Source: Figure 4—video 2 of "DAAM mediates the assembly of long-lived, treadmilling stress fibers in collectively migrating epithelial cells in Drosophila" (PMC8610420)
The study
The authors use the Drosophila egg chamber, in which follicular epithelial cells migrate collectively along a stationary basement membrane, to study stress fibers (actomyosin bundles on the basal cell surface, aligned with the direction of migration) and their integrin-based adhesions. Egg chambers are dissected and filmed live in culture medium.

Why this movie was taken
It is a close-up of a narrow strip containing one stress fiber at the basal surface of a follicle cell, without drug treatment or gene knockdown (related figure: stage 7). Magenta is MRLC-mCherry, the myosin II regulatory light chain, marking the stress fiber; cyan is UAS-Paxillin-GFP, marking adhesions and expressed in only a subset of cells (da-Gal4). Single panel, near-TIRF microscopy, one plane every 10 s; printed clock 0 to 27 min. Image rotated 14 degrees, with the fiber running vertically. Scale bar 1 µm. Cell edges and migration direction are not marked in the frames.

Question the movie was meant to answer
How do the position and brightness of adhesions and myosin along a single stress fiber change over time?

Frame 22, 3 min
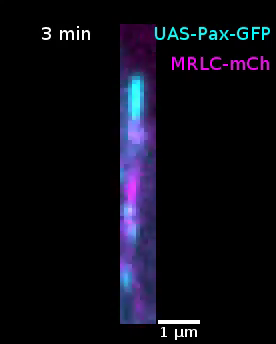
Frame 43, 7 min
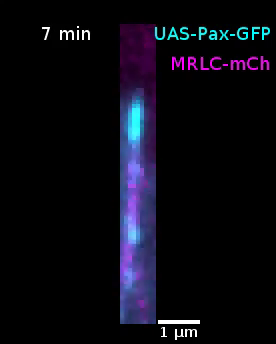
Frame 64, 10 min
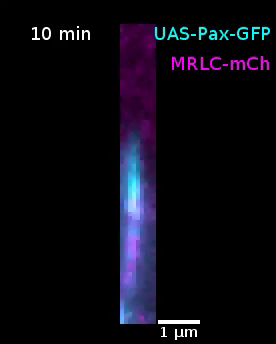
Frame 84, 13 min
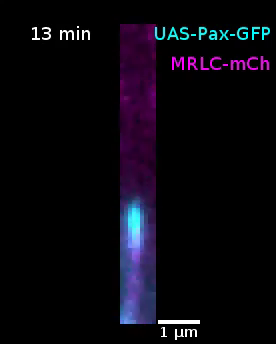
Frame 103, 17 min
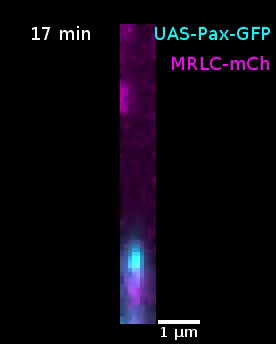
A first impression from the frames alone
The rear anchor advances by handover to a patch that was already riding on the moving fiber. Frames: the inboard patch keeps pace with the plaque for several minutes. Paxillin then fills the gap between them, and by frames 61-66 the brightest paxillin lies at the patch, while the old plaque becomes a dim tail that is nearly gone by frame 75. The background does not describe this. Inference: a reserve adhesion on the moving bundle takes over load before the outer plaque is released, so the cell is never unanchored at the rear. Alternatives are paxillin redistributing inside one long adhesion, or a patch that was just above the TIRF depth coming down to the membrane.

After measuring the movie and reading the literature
Rear cell anchor leaps to a creeping neighbour
On one contractile cable at the back of a crawling fly egg-chamber cell, the last anchor spot dimmed while a weaker spot about one micrometre ahead, already creeping forward, brightened and became the new last anchor; the paper already describes this as anchors merging, and the full pattern was seen in only 2 of 25 comparable replacements.

What cannot be claimed comes first. Whether the patch carries load, contains integrin or receives the plaque's own molecules cannot be tested in these movies. The one available test of a 'reserve anchor' came out against it: 51 internal adhesions that faded without taking over crept as much as the 25 that became the rear anchor (median 0.065 against 0.078 µm/min, p=0.28; relative speed p=0.91).

The event itself is real, once, on one fiber. Follicle cells crawl with actin-myosin cables gripping the basement membrane through paxillin-containing adhesions. The rear plaque crept from 1.9 to 2.67 µm between frames 25 and 55; the brightest paxillin then leapt to 3.7-3.8 µm by frames 59-61, where a weaker patch had been approaching at roughly 0.1-0.24 µm/min with the rear-most myosin. A site at 4.95 µm stayed still, excluding drift. The old plaque left a tail that faded by about frame 75.

The main movie is saturated, so I found the same fiber in the wide-field Figure 4-video 1, confirmed by matching pixel noise. Unsaturated, the outer peak falls from 131 to 62 as the inner rises from 52 to 85 over frames 52-60, with total paxillin down only about 12% by frame 66. Three details go against the first wording: the gap widened rather than staying fixed; the new maximum formed 0.2-0.5 µm behind the patch's myosin peak; and the main rise overlaps the plaque's fall.

Repeats are weak. Among 25 automated replacements in that one egg chamber, this event included, the incoming adhesion moved at more than half the outer speed in 9, brightened by more than 20% in 7, and showed the whole described pattern in 2. The wider field suggests why some partners move: internal adhesions near the rear creep at about 0.05 µm/min and those 5-8 µm away hardly at all.

The best explanation is merging with an internal adhesion that is creeping with the shortening bundle; forward remodelling of one long adhesion is the main rival and not sharply separable.

The source paper already reports this merging and cites this movie: about 20% of stationary adhesions are subsumed, and 74% of sliding adhesions merge with at least one. Figure 4D shows merges and Figure 4A plots forward-bending internal traces. What the text leaves out is that the partner may already be moving and that the bright site steps about 1 µm. That is a small refinement, and older cell-culture papers I could not open may contain it.

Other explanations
1. Remodelling inside one long adhesion (about 23%): paxillin is added on the inner side of the lagging plaque and lost on its outer side. FOR: the gap fills before the jump, the total is near-constant, the new peak sits at the myosin edge rather than the myosin peak. AGAINST: resolved trough between two peaks until f53 and a 1 µm maximum jump in 40 s. Not sharply separable from merging.
2. Patch descending from above the near-TIRF depth (about 3%): AGAINST, it is visible for at least 5 min before and the outer loss is complementary; one plane cannot wholly exclude it.
3. Display, bleed-through, drift or focus artefact (about 2%): AGAINST, unsaturated in video 1; the main myosin peak at 4.0 µm is a paxillin minimum; the 4.95 µm site stays still.
4. A second fiber sliding into the strip (about 2%): AGAINST, wider-field crops show one fiber with a terminal plaque throughout.
SEPARATELY, the first reader's 'reserve adhesion takes over load before release': untested, and not favoured by the overlapping timing or by the fading-adhesion control.

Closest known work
PMC8610420 (source, opened) is the nearest: same sliding and merging, this movie cited. Left as new: the partner's creep before merging and the step in the bright site, both small and the creep already visible in its Figure 4A.
PMC11217342 (opened at passages): focal adhesions in cultured cells slide inward after myosin builds up near them, usually then disassembling; same contraction-driven sliding, no partner adhesion.
PMC3312244 (not opened, abstract only): review of actin at focal adhesions.
PMC7263567 (not opened, abstract only): integrins and basal actomyosin in follicle cells, not rear merging.
Older sliding-adhesion papers cited by the source (Ballestrem 2001, Laukaitis 2001, Rid 2005, Wehrle-Haller and Imhof 2003) were not read: two guessed ids were not in the open collection and title searches for two of them missed. A stepwise handover may be described there.

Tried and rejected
Rejected: 'a co-moving patch is a selected reserve anchor' (fading internal adhesions move as much, p=0.28 and 0.91). Rejected: 'takeover before release' (rise and fall overlap). Replaced: the loose count of 64 candidate replacements, 28 of 60 co-moving with gap >=0.5 µm, which included false pairs with near-still or backward outer adhesions, by the restricted set of 25, of which 9 co-move. Whole-strip kymograph on the wrong columns hid the fiber, redone on x=128-140. Short-template matching gave a false parent fiber; the full-length match found it and noise correlation verified it. Backward ridge-following in paxillin locked on a stationary neighbour site (3.1-3.2 µm), so the patch's history rests on the myosin ridge and a broken paxillin track. CK-666 movie too crowded to score.

